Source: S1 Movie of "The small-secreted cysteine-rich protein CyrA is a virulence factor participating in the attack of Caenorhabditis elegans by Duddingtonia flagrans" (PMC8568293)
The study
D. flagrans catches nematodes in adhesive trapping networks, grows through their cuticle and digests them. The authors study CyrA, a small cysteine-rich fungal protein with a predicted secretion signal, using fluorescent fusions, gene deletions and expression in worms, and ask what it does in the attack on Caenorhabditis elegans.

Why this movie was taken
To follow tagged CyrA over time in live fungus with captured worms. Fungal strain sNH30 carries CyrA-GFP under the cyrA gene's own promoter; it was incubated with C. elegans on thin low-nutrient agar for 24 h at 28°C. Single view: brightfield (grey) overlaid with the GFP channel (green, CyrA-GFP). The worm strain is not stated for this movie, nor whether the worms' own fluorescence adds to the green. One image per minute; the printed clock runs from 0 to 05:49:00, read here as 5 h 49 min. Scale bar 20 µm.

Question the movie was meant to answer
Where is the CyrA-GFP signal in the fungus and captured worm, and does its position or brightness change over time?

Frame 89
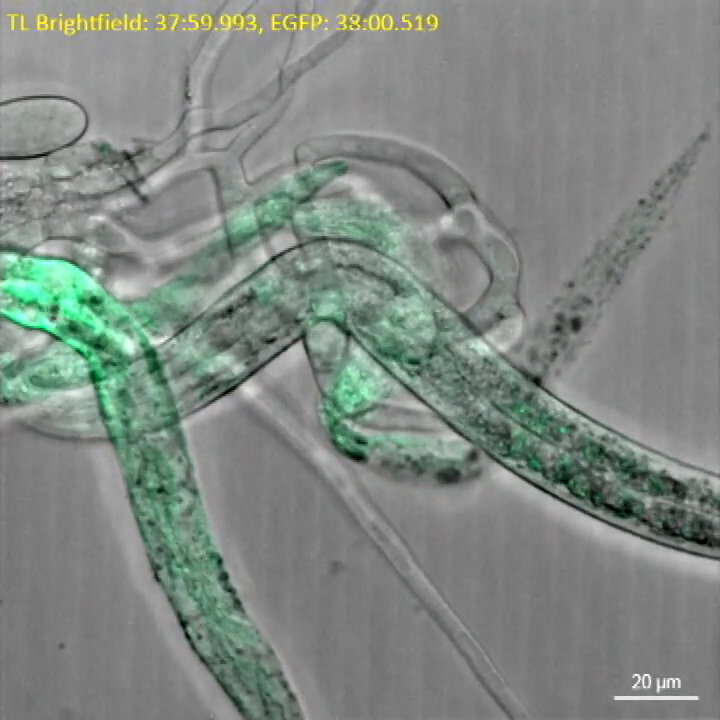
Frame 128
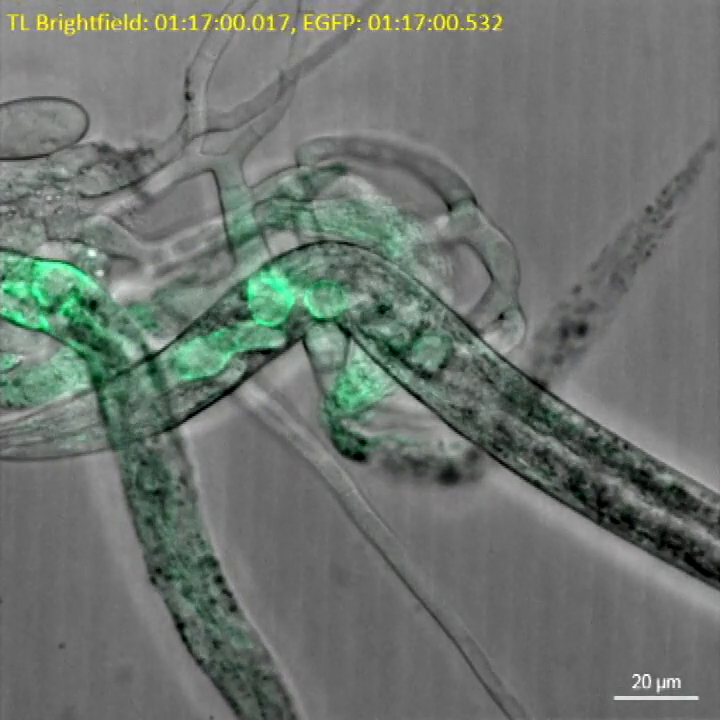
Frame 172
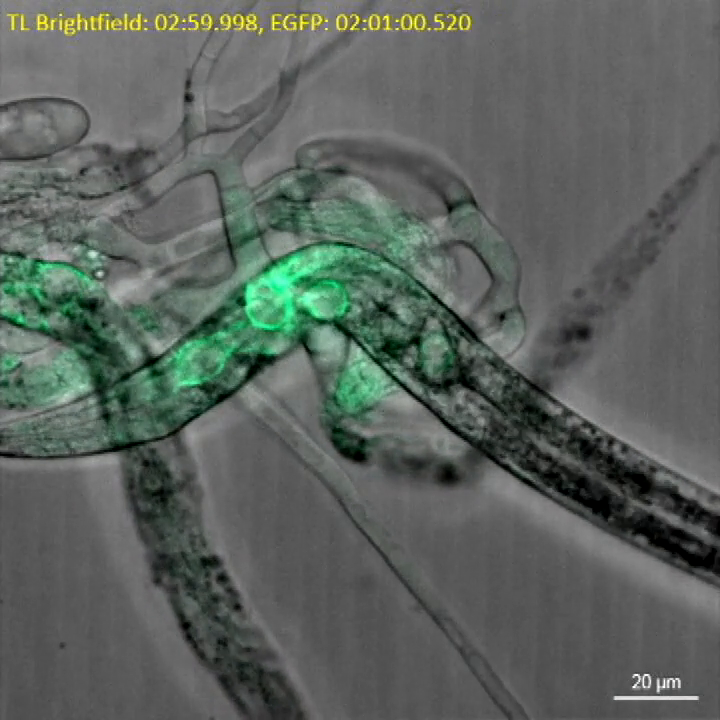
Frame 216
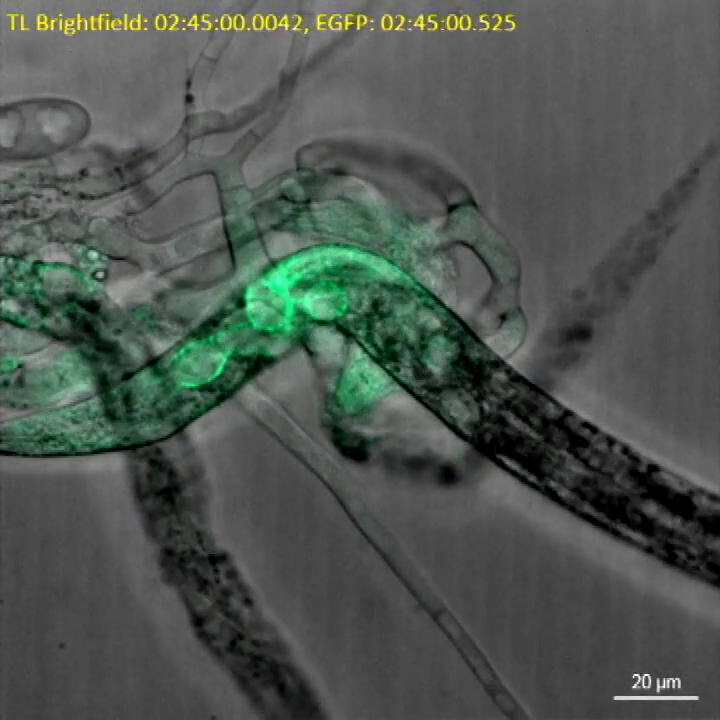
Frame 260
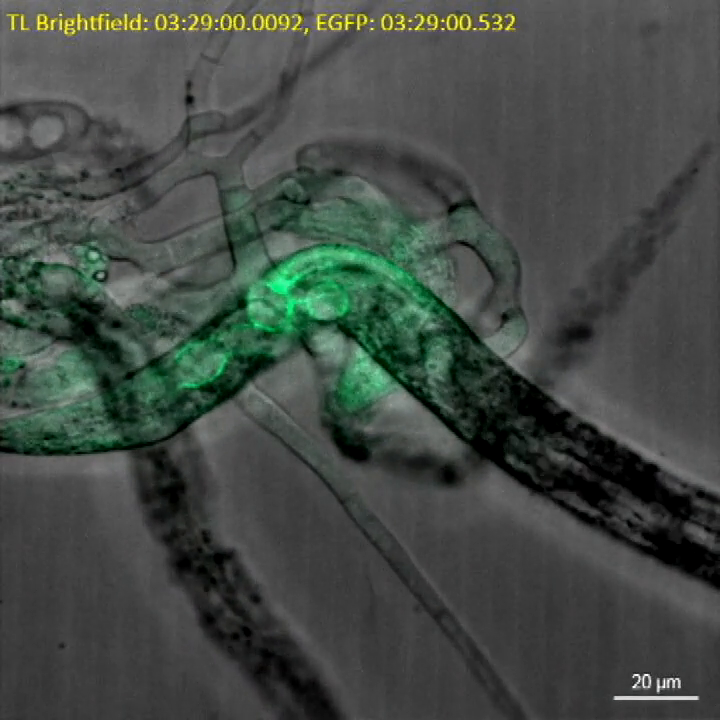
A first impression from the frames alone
The 'oval fungal cell' may be the worm's pharynx outlined by CyrA-GFP. Seen: a smooth oval is faintly visible around frame 89 and clear by frame 100. It lies roughly 20 µm from the nearest bulb, with no trap contact or connecting hypha visible. A narrow strand then links it back along the body axis to the bulbs (frames 110-130). Later the signal sits in a thin, partly dotted outline around a darker centre (frames 140-240). A terminal-bulb-like body lies on the same axis just past the bend. Established: the C. elegans pharynx has an oval metacorpus, a narrow isthmus and a rounded terminal bulb, all wrapped in basement membrane. Inference: oval, strand and rear body fit that sequence at least as well as a fungal cell growing backwards toward its own bulb. If so, a fungal protein, or fluorescence caused by attack, selectively marks the surface of a host organ before diffuse signal fills the head. That would be a host-side target and evidence for export.

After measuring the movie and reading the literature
Oval in worm head: probably a third bulb
In one trapped worm, a glowing oval in the head that might have been its feeding organ is better read, though not proven, as the third fungal entry point that the authors count, because it lights up together with two fungal bulbs and sends out a strand at about the speed of a growing fungal thread.

No pharynx marker, wall stain, z-stack or untagged control exists for this movie, so what the oval is made of is untested. What follows rests on one oval and two bulbs in one worm.

A worm caught by the CyrA-GFP fungus shows a glowing oval on the head side of two infection bulbs. The first reader asked whether it is the pharynx, outlined by exported fungal protein.

The structures are real. A compact green body appears at frames 88-92, within minutes of both bulbs. A strand then links it to bulb 1, and later the signal sits in a thin outline.

Several results favour the pharynx. The gut begins behind a terminal-bulb-like body past the bend, so the left end is the head, and the oval lies about halfway from nose to that body, where a metacorpus belongs. The oval lengthens but does not widen (10.3-11.4 µm, frames 90-122), whereas bulb 1 does. Brightfield at the oval before the GFP matches later images better than at the bulbs, though worse than ordinary head tissue.

Other results favour a fungal cell. The strand is a tapered front leaving the oval, moving from 5.2 to 13.9 µm between frames 94 and 110, about 0.54 µm/min. Invasive hyphae of a related fungus grow at about 0.7 µm/min. Protein spreading from the bulbs onto the pharynx should reach the nearer isthmus first; the reverse was seen. The claim that no hypha is near is wrong: in frames 66-72 an out-of-focus hypha crosses the worm, its line passing about 3 µm from the oval's centre. No entry hole is resolved.

Other movies do not decide it. S3 has one head ring of constant size, called a bulb by the authors, without a strand. Neither the Brefeldin A nor the exoA-deletion movie shows such a body; both interfere with CyrA delivery, so that fits either reading.

The paper weighs most. Its legend for this movie counts three penetration sites in the head at minute 42, frame 93. Three bodies are distinct then: two bulbs and the oval. The legend does not point to them, so the match is inferred. Fig 3B shows the oval without comment. CyrA at the bulb membrane would explain the outline.

A loose end: the strand carries GFP along both edges at 140 min, while the Discussion says later micrographs show no fusion protein around trophic hyphae. That counts mildly against a hypha, or is a small addition.

Verdict: third infection bulb with an outgrowth, about 73%; pharynx, about 20%. A pharynx marker with a fungal wall stain would decide.

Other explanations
1. Pharynx (metacorpus, then isthmus) labelled by exported CyrA-GFP, about 20%. FOR: by hand-measured path the oval is about 53 µm from the nose and the terminal-bulb-like body about 108 µm (coordinates; ratio 0.49, near general expectation); constant width from first detection; partly stable brightfield; axial strand; late outline. AGAINST: the front runs from oval to bulb 1, whereas export from the bulbs should reach the nearer isthmus first; no distinct smooth oval was identified by eye in brightfield before GFP; the legend's three sites would lack their third.
Brightfield patch correlation, frame 84 to frames 96 and 140: oval 0.87 to 0.59, head tissue 0.95 to 0.84, bulbs 0.82 to 0.26 and 0.64 to 0.40, terminal-bulb area 0.76 to 0.54. Intermediate, so undecided.
2. Forward side branch of bulb 1, about 4%. AGAINST: the oval is present about 18 minutes before any link.
3. Worm autofluorescence or tissue damage, about 3%. AGAINST: onset together with the bulbs; no untagged control exists to exclude it.

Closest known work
Nearest: PMC8568293 (source, passages opened): three penetration sites, CyrA at the bulb membrane. Same structure counted; no pharynx reading, no shape or growth of the oval described. Left over: the measured outgrowth and its labelled edges, in one worm.
PMC13679648 (passages opened): A. oligospora bulbs expand isotropically to about 82 µm², then invasive hyphae grow at about 0.7 µm/min. Same sequence; other species and markers, and isotropic widening was not seen in our oval.
PMC11237121 (passages opened): CyrA in the bulb beneath the cuticle, NipA at the outer entry site; no pharynx labelling in the passages returned.
PMC12377627 (passages opened): CyrA-mCherry appears at the bulb as soon as it forms; pharynx mentioned only for chitin and as a marker.
PMC6453484: listed in search, not opened.

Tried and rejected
- Fixed narrow kymograph suggesting the strand lit up at once at frames 119-122: attributed to the strand lying off the sampled line, since the widened path shows a steady front.
- Brightfield correlation as a test of pre-existing anatomy: undecided.
- Half-maximum extents on the head side of the oval and automatic sizes before frame 90: contaminated by the neighbouring bright worm, not used.
- 'The oval widens like the bulbs', written in the first version of this report: withdrawn; its width is constant at 10.3-11.4 µm over frames 90-122.
- Rear ring as terminal bulb: not established.
- S3 ring as a metacorpus: constant size is compatible with it, but frames are 5 min apart and a trap arm lies beside it; untested.
- Three searches on this fungus's secreted proteins and their host location: no pharynx labelling named in the results.

